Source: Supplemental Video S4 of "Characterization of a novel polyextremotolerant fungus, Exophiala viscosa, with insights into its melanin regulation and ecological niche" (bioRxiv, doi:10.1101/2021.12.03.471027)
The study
The authors isolated two strains of a black yeast, Exophiala viscosa JF 03-3F and JF 03-4F, from a biological soil crust in British Columbia, Canada. They describe the strains' genomes, cell form, growth, stress responses and melanin production.

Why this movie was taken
It is part of the basic description of how the strains bud. The text cites Video S4 for wild-type JF 03-3F, but its video numbering is not fully consistent, so JF 03-4F cannot be excluded. Cells grown 5 days in liquid malt extract medium were diluted and placed between a slide and a malt extract agar slab, sealed with VALAP (Vaseline, lanolin, paraffin) pierced for air. A single field is shown in grey transmitted light, without fluorescent markers, on an inverted EVOS fl microscope with a 40x objective. Cells settled for 2 h; the methods give one image every 30 min for 72 h, but the time per movie frame is not certain. No clock or scale bar is printed.

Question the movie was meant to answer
Where on the mother cell do new buds form, and what shape and arrangement do the cells take as they multiply?

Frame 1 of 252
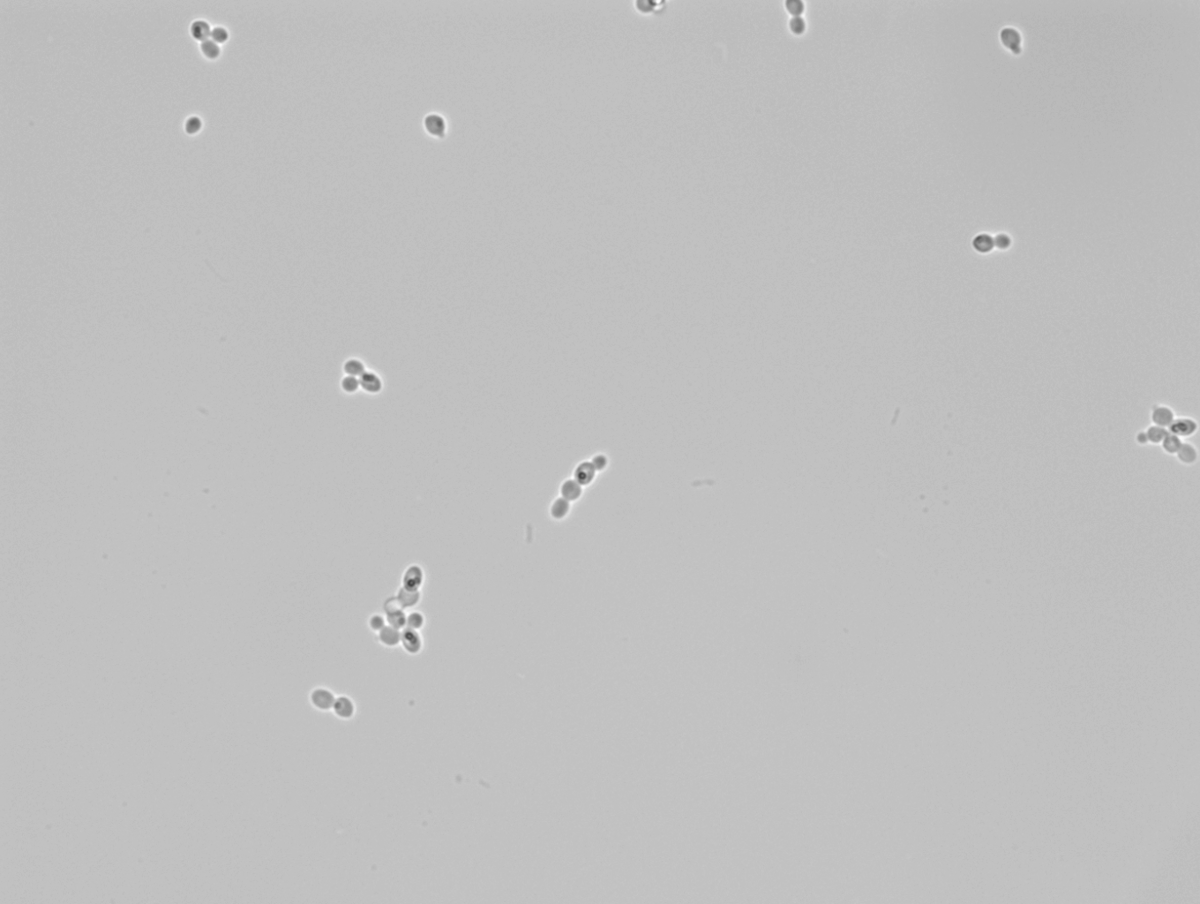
Exophiala viscosa is a black yeast, an ascomycete that here grows as single budding cells between glass and nutrient agar. In budding fungi generally, Cdc42-based polarity machinery picks a site on the cortex, and secretion and local wall softening push out a bud there. The bud enlarges, receives a nucleus and is closed off by a septum. Where the next site is chosen, and how readily daughters detach, sets whether the cells form chains, branched clusters or separate yeasts. The movie will probe that choice as cells from a five-day culture meet fresh medium.

The population is sparse and unsynchronised. Two isolated cells each taper into a small bud at one narrow end, which points to polar budding, while pairs of unequal size look like mothers with well-grown daughters. A chain of four, with a small cell at one end, suggests end-to-end budding without release. In the trios, two smaller cells lie against one larger cell, so a mother may bud more than once around the same end, though attachment alone cannot show parentage. Several ovoid cells hold dark, refractile inclusions, probably vacuoles or lipid stores from the older culture; without a stain, their darkness is not evidence of melanin. No hyphae are visible.

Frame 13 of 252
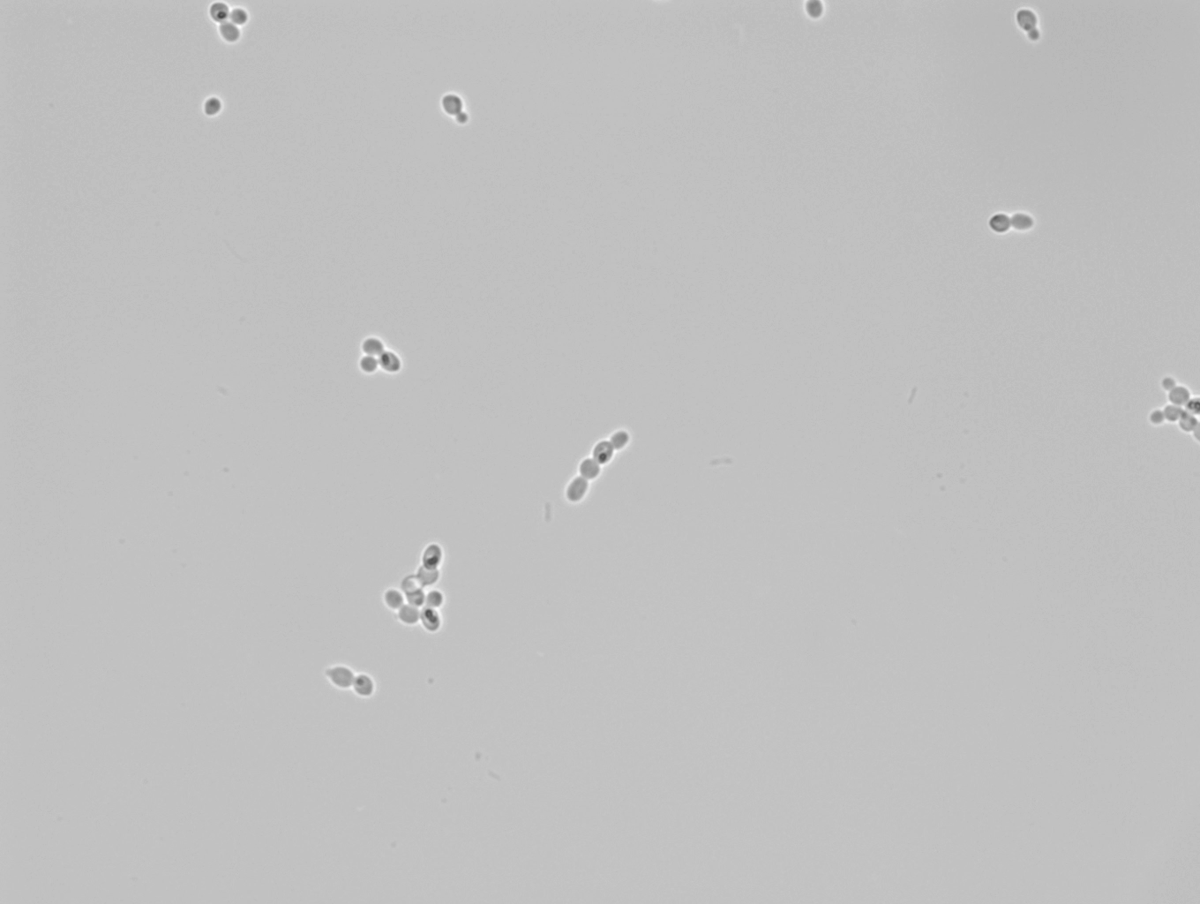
The cells are now growing in the fresh medium, putting new wall mainly into buds and young daughters. In both isolated cells, the tapered tip has swollen into a small round bud joined by a narrow neck, confirming the polar budding inferred earlier. In the lower pair, the paler cell has pushed out a pointed tip at its free end, opposite the junction with its partner. An outer cell of the edge cluster has likewise raised a bud facing away from its neighbours. Secretion is probably being focused at these distal poles, which would extend chains outward.

Small daughters have also enlarged: the end cell of the four-cell chain and the smaller partner of the right-hand pair have gone from round to ovoid. None of the cells that stay in view has visibly separated. The upper trios and the lone round cell show no clear new bud, so cells are still out of step. Dark inclusions shift within their cells, which fits mobile granules, perhaps inside vacuoles, better than fixed wall pigment.

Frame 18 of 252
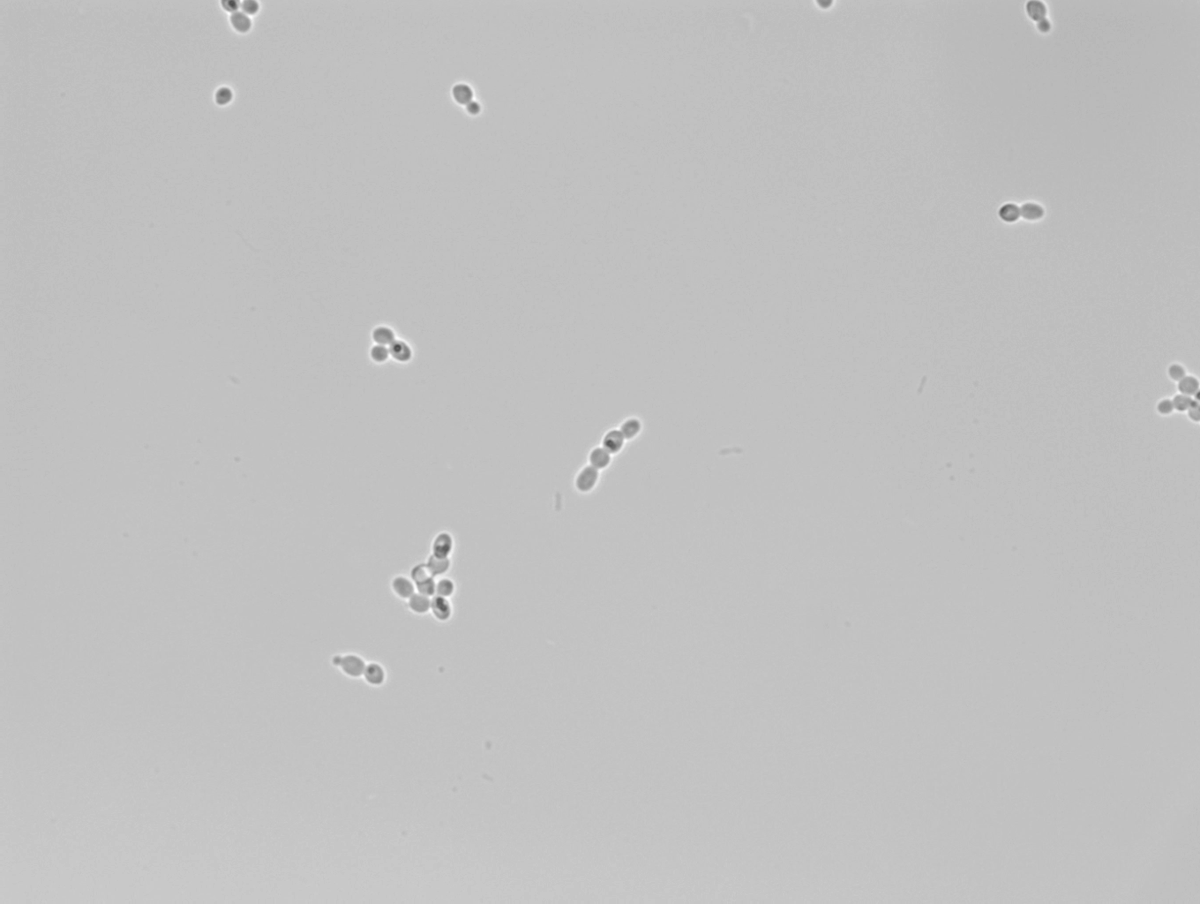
The newest bud has moved from emergence to swelling. On the paler cell of the lower pair, the pointed tip is now a small round knob with a narrow neck. A focused patch of secretion probably breaks through the wall first, after which wall growth spreads over the bud while the neck stays narrow, as in baker's yeast. Each exposure is held for four or five movie frames, so a single step separates point from knob and the speed within it cannot be read. The mother hardly changes size, so growth is going mostly into the bud.

This cell is now held at both poles, by its partner and by its new bud. If it is the younger of the pair, the chain is growing from its tip; if the older, it buds at both ends. The movie has not yet shown which.

Earlier buds are also filling out: those on the two isolated cells and the edge cluster are larger, and an outer cell of the lower cluster has become more ovoid. The lone cell and the central trio show no clear new bud, and no daughter visibly detaches.

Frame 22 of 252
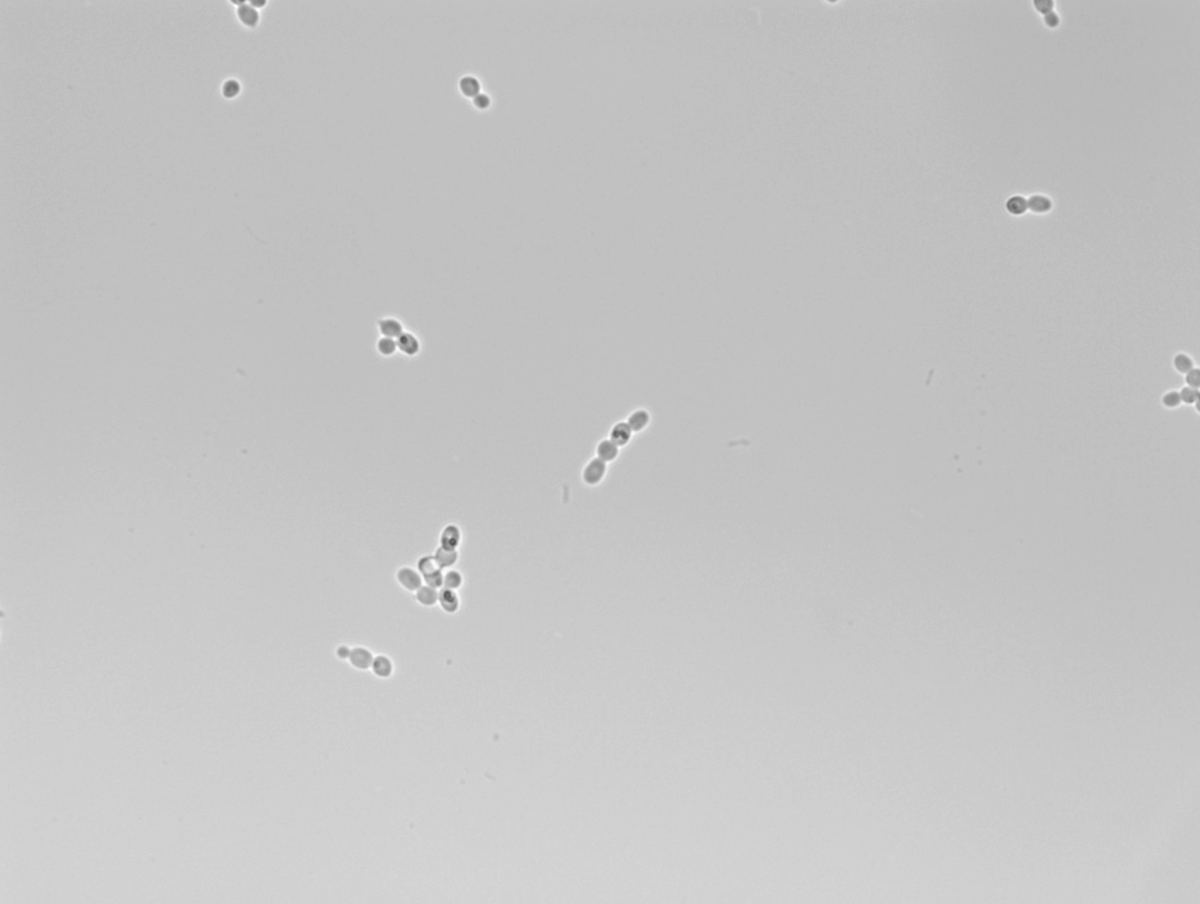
A daughter-like cell in the central trio now appears to start its own bud. Its smooth outline has gained a small pointed tip at the end facing away from the larger, inclusion-bearing cell, resembling the first stage seen earlier in the lower pair. If that larger cell is the mother, the daughter is budding from its distal pole while still attached, which would lengthen a branch. The tip is still tiny, so it needs to swell to be confirmed. The lower, paler cell of the upper-edge trio has also sharpened at its free end.

Existing buds keep expanding behind narrow necks. The lower pair's bud is a larger sphere, the upper isolated cell's bud is fuller, and the edge cluster's outer bud is becoming ovoid, so daughters probably start round and then elongate as growth is redirected along one axis. Dark inclusions still change shape and position within cells that otherwise hold their size, supporting mobile contents. The lone cell remains unbudded, and no daughter visibly separates.

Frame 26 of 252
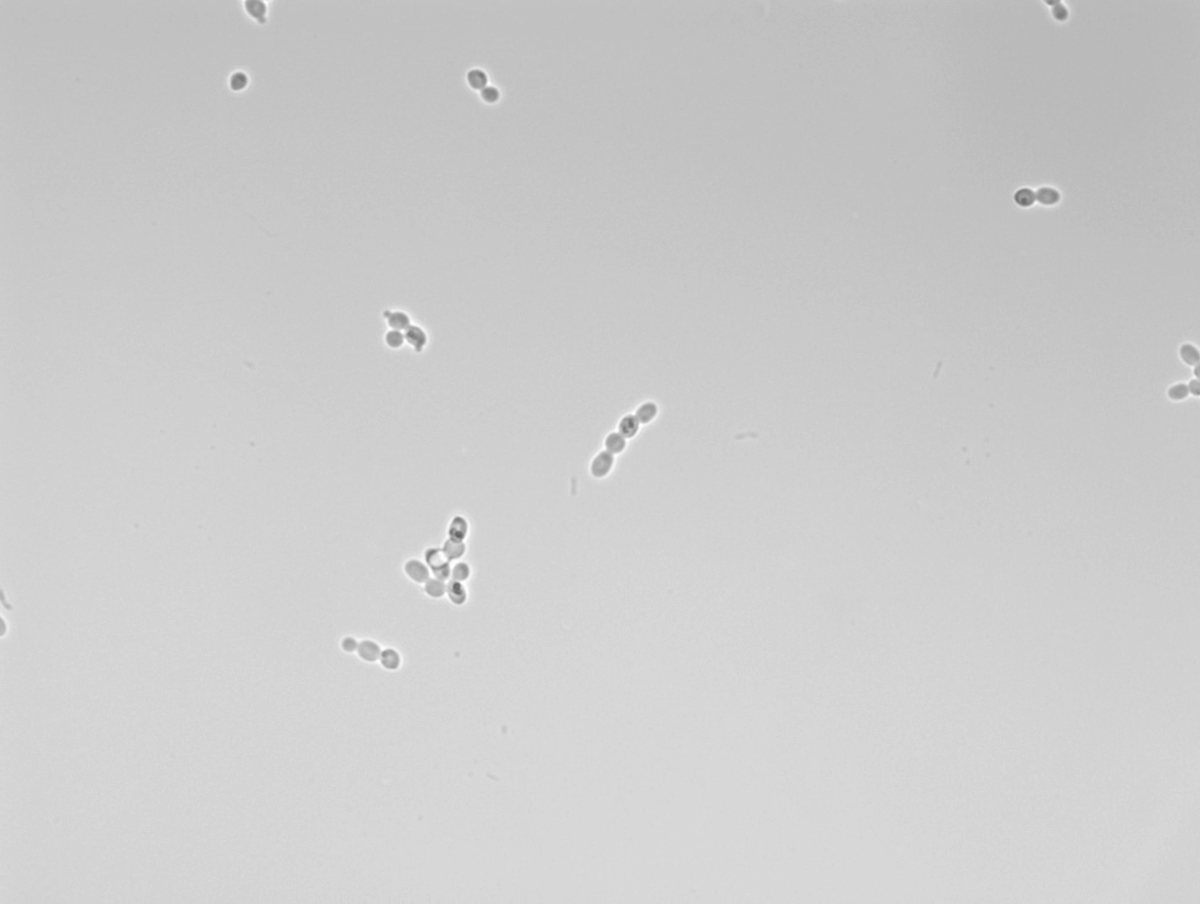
The large inclusion-bearing cell of the central trio has now budded from its free end, facing away from both smaller cells. If the smaller cells are its daughters, this mother has switched poles, so polarity machinery can use both ends. The lower, paler cell of the upper-edge trio also carries a small knob opposite its attached partners. If it is a daughter, it too is budding from its distal pole, though parentage remains inferred.

The smaller trio cell's tip has become a round knob, confirming the bud suspected earlier. Both it and the presumed mother now grow buds while still joined, so attachment does not block a new cycle; repeated, this would build branched clusters.

The lower pair's bud and the upper isolated cell's bud keep enlarging. In the budding trio cell, the compact dark inclusion becomes more diffuse, perhaps through vacuole remodelling, but a similar change in an unbudded chain cell argues against a specific link to budding. The lone cell shows no clear bud.

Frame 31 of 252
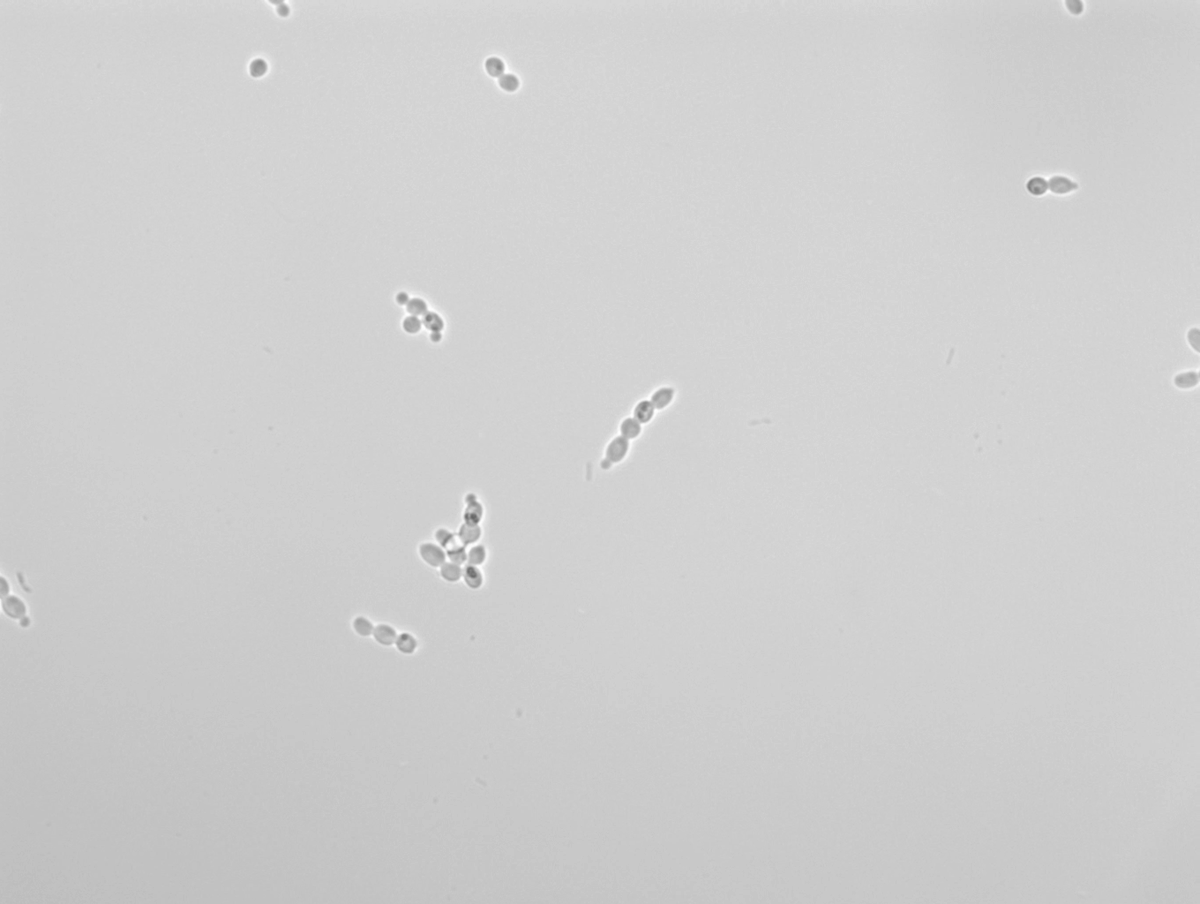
Several attached cells have started buds almost together, nearly all at free ends, so chains are being extended from their tips. The clearest case is the right-hand pair: its paler partner, which earlier grew from round to ovoid as a young daughter would, now raises a pointed tip opposite the junction. This is the best evidence so far that a daughter buds from its distal pole while still joined.

In the four-cell chain, one end cell tapers and then forms a small round bud, while the other end cell is only beginning to point. The two inner cells stay unbudded; with both poles occupied, they may lack a free polar site, or may simply be at another cell-cycle stage. The top cell of the lower cluster also buds outward.

The lower trio's newest cell has elongated from a sphere to an ovoid, supporting round-then-axial growth. Both central-trio buds now have distinct necks, confirming the mother's bud. The lone cell and upper pair show no clear new bud, and no daughter visibly detaches.

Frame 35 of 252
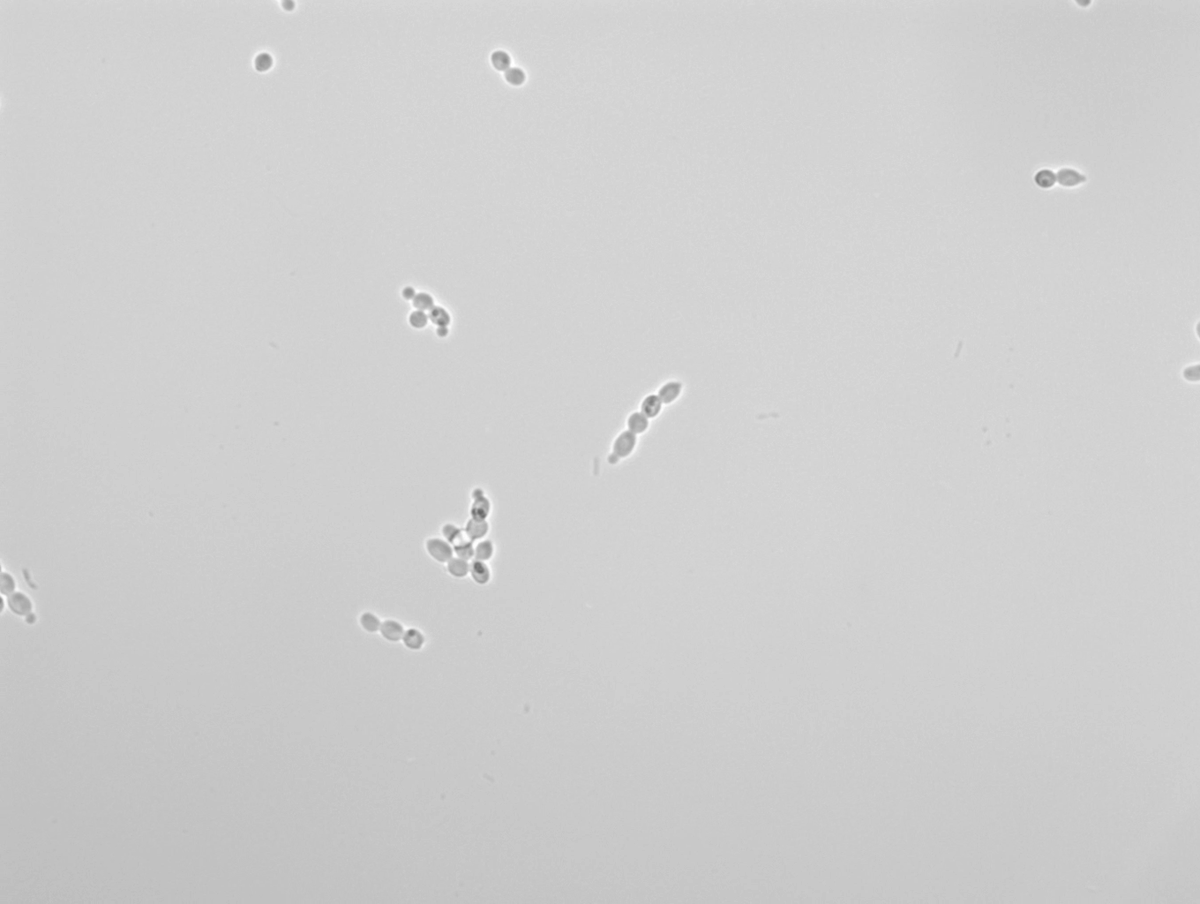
The cells show no change here that can be read as biology: one exposure is held from frame 31 to 35, so their stillness says nothing about growth rate and is not a pause in budding. The held view offers one further candidate site. In the lower trio, the inclusion-bearing end cell looks angular at its outer side, opposite its neighbour, and needs visible growth to confirm a bud there.

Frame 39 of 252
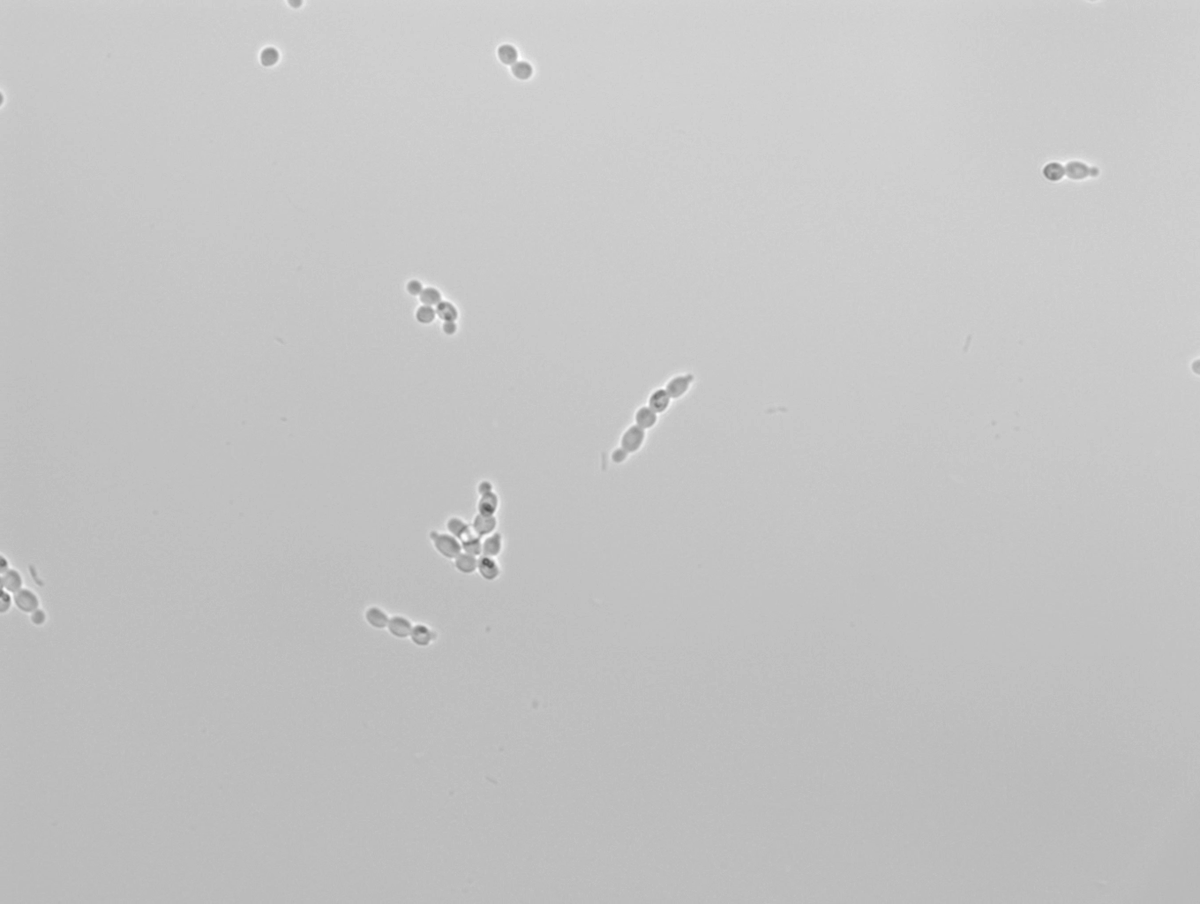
New buds are breaking out at the free ends of attached cells, so chains and clusters keep growing outward. The right-hand pair's pointed tip is now a knob, one exposure after the point appeared, the same sequence as in the lower pair. The pointed upper end of the four-cell chain has extended into a small knob too, so both chain ends carry buds.

The suspected site on the lower trio's inclusion-bearing cell is confirmed by a small tip opposite its neighbour. If this older-looking cell is the founder, it has used both poles, like the central trio's presumed mother. Two outer cells of the lower cluster also raise tips facing away from their attachments, probably because the junctions occupy their other poles.

Older buds, including the central trio's two, are fuller spheres. The chain's inner cells, the lone cell, and the upper isolated cell with its now full-grown daughter show no clear new bud, and no daughter visibly detaches.

